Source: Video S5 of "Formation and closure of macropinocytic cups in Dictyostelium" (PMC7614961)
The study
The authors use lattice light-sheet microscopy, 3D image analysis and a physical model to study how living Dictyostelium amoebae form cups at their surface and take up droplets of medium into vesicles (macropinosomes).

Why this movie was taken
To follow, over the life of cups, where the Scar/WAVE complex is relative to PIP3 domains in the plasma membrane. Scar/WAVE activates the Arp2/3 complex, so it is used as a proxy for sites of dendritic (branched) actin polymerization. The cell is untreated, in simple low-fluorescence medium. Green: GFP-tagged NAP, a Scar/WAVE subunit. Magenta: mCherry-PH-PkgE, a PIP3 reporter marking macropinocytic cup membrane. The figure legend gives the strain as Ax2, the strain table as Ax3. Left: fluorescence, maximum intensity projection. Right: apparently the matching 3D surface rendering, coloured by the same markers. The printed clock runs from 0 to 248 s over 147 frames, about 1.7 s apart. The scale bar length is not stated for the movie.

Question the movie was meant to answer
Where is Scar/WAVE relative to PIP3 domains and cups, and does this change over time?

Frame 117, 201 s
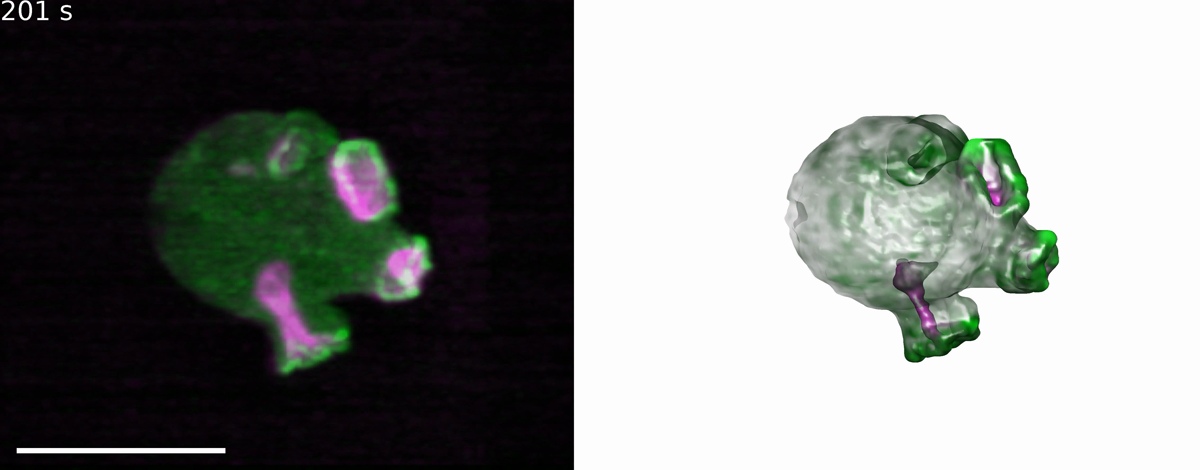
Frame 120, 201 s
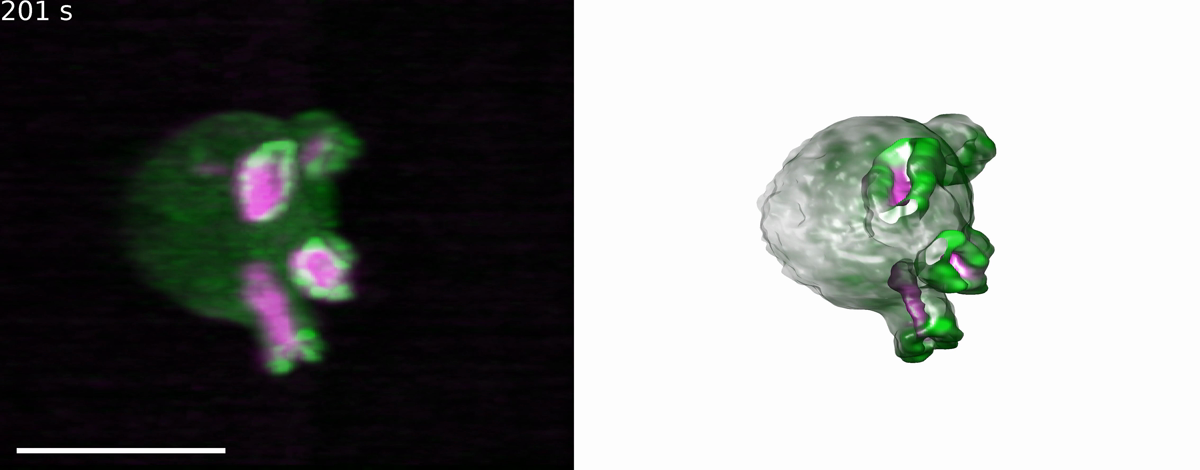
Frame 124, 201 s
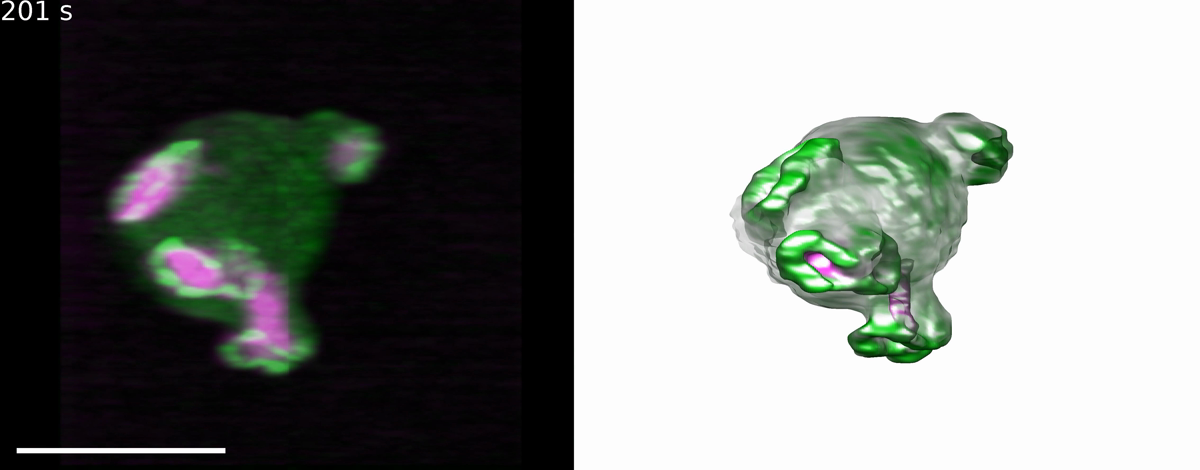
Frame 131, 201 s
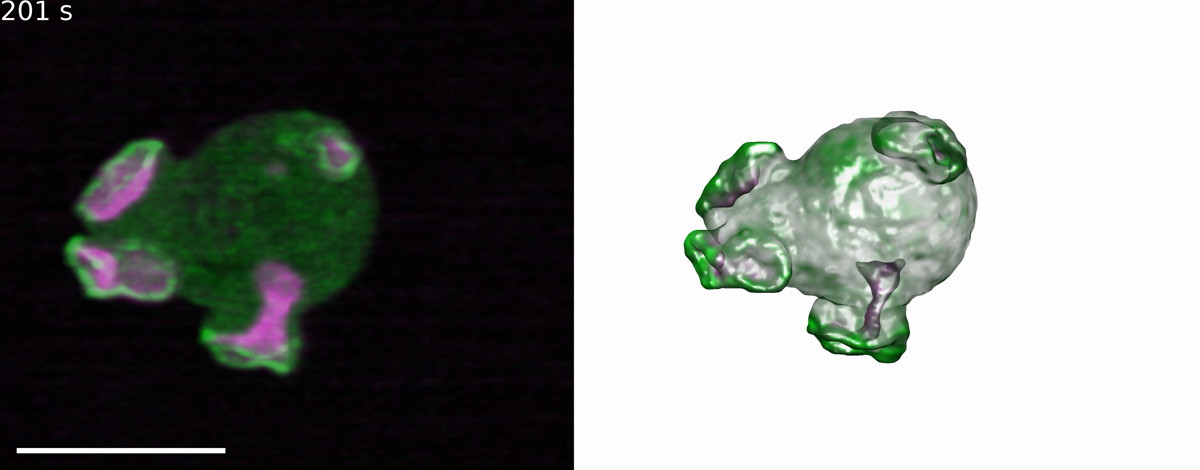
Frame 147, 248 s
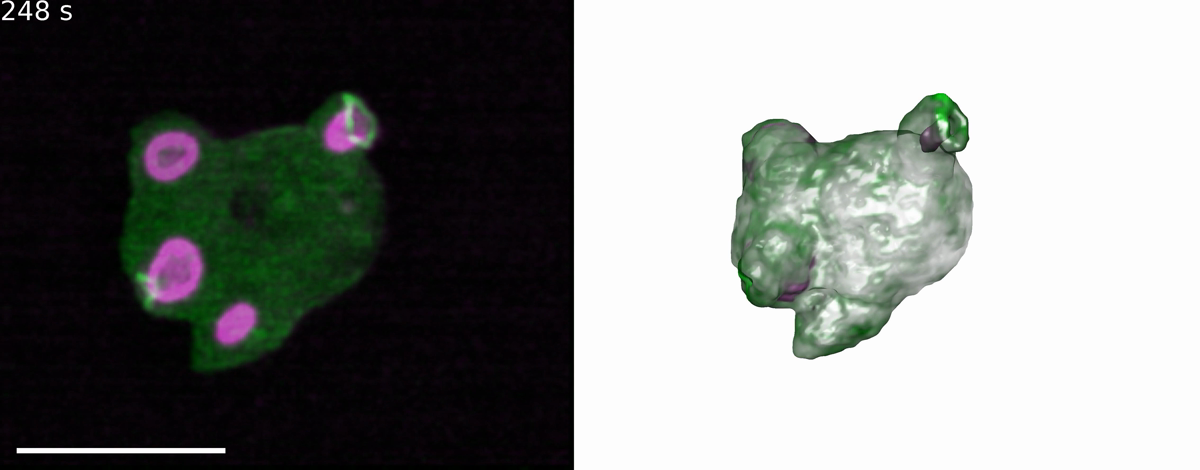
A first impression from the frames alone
A pocket leaves the base of an open cup at a neck with no detectable Scar/WAVE. Seen: at 204 s a PH-PkgE-lined tube still joins the rounded pocket to the lip. By about 208 s it is broken, and the pocket then fades by about 225 s. NAP stays on the lip throughout, and none is seen at the neck. The rotation at 201 s shows that this separation is not a projection effect. Known: closure at the lip and at the base have both been described, with a proposal that lip actin acts on the base through membrane tension. Inference: the neck is cut by something other than local Scar/WAVE, such as tension, formin-built actin, contractility or scission proteins. The neck was visibly narrow for at least 10 s before the break, so it may sit in a metastable state until a threshold is crossed.

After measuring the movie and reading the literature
A drinking cup pinches off at its base
In one cup of one amoeba, the base lengthens into a tube and a vesicle separates, with the actin-promoting complex seen at the lip but not detectably at the break; the source paper already shows and explains this same event.

Two tests the claim needs cannot be run here. No fluid dye shows whether the pocket is sealed, and no 3D view exists after the break: the rotation at 201 s precedes it. The count is one scoreable base closure, in one cell; a second candidate on the left overlaps bright rims and was not scored.

Within those limits the observation stands. The cup on the lower flank lengthens into a PIP3-lined tube. From 188 to 204 s its length grows from 72 to 102 px while the neck shrinks from 32 to 19 px. It is one piece at 204 s and two at 208 s. The inner pocket's PIP3 fades to background by 225 s, while the membrane left behind later closes at the lip.

Scar/WAVE stays bright at the lip. At the break site green reads 84-88, close to two closed macropinosomes of matched PIP3 brightness (79 and 83) and far below the lip (155-177). The same cup's later lip closure reaches 163-169, so the measurement can find a real signal. Counting against a strict zero, the neck is brighter than plain cytoplasm, slightly brighter than the pocket wall, and reaches 92-95 in some rows. A weak signal, or a pulse shorter than 3.4 s, is not excluded.

That the neck breaks without lip-like Scar/WAVE is therefore supported for this cup. Its cause is untested here. The authors infer lip polymerization, rising tension and delamination, from separate F-actin movies and a model. Formins, myosin-I and scission proteins were not imaged during this closure; Myo1E follows PIP3 in cups generally. The metastable neck is not supported, since narrowing is progressive with only one flat step.

All this is in the source paper. Figure 3D-F is this very cup and break, with split channels and the statement that Scar/WAVE is absent from the basal closure site; Figure 3H pools six base closures. The text gives the same positive control. Figure S4 reports the deepening. The authors' review repeats the conclusion, and an earlier simulation produced closure at the waist.

What remains is a neck-width trace of one cup. Dye imaging at 1 s with a formin, myosin-I or dynamin marker would test the published model rather than follow a new finding.

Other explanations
1. Brief or weak Scar/WAVE (or Arp2/3) signal at the neck. For: 3.4 s sampling; neck green up to about 10 units above PH-matched controls. Against: no rise at the break site before or after (frames 134-137), while lip closures are bright over several frames. About 8-10%.
2. PH-thin tether keeps the pocket open after 208 s. For: the paper reports tethers of 10 s or more and says release is incomplete until they rupture; the pocket keeps a tapered tip at 208-215 s. Against: no bridge seen. About 25%; only dye would decide.
3. Metastable neck released at a threshold. For: final break within one interval. Against: the neck narrows from 32 to 19 px over 16 s, flat for only one step, 198 to 201 s. About 8%.
4. Formin-built actin, myosin-I or dynamin contributes materially. Untested here. Fig S3 shows Myo1E matching the PIP3 distribution, so it would be present on such membrane; myosin-II is not detected in cups. About 30%.
5. Projection artefact in the separation. The rotation does not test it. Against: the authors score it as base closure, and similar separations occur in S3 and S7. About 2%.

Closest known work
PMC7614961 (source, opened): same event, same conclusion, same control; nothing left as new except a neck-width trace of one cup.
PMC7616836 (authors' 2024 review, opened by passages): states again that Scar/WAVE remains at the lip and not at the base closure site, implying remote drive.
PMC8560551 (Saito and Sawai simulation, opened by passages): cup closes at its waist while the open half continues, with force at the patch edge; theory, no reporter at a neck.
PMC5576516 (abstract only): friction-driven scission by tube elongation on BAR-scaffolded tubes; different system.
PMC5154761 (abstract only): Scar/WAVE ring around PIP3 patches; the abstract does not treat base closure.

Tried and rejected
Row-wise half-maximum width failed where rows left the tube or crossed the break (zeros), so a connected-component width was used; its values for frames 90-92 picked the lip edge and are not used. The first crosstalk control (all PH-bright pixels in frame 147, mean 99) was contaminated by NAP-positive cups; replaced by two clean macropinosomes, 79 and 83. Raised neck green as Scar/WAVE recruitment: rejected as lip-like signal, though a weak excess remains possible. Rotation as evidence about the gap: rejected, it predates the break. Metastable plateau: rejected. Left-hand cup at 171-188 s as a second event: not scoreable. No micrometre sizes are given because the movie bar is unlabelled.

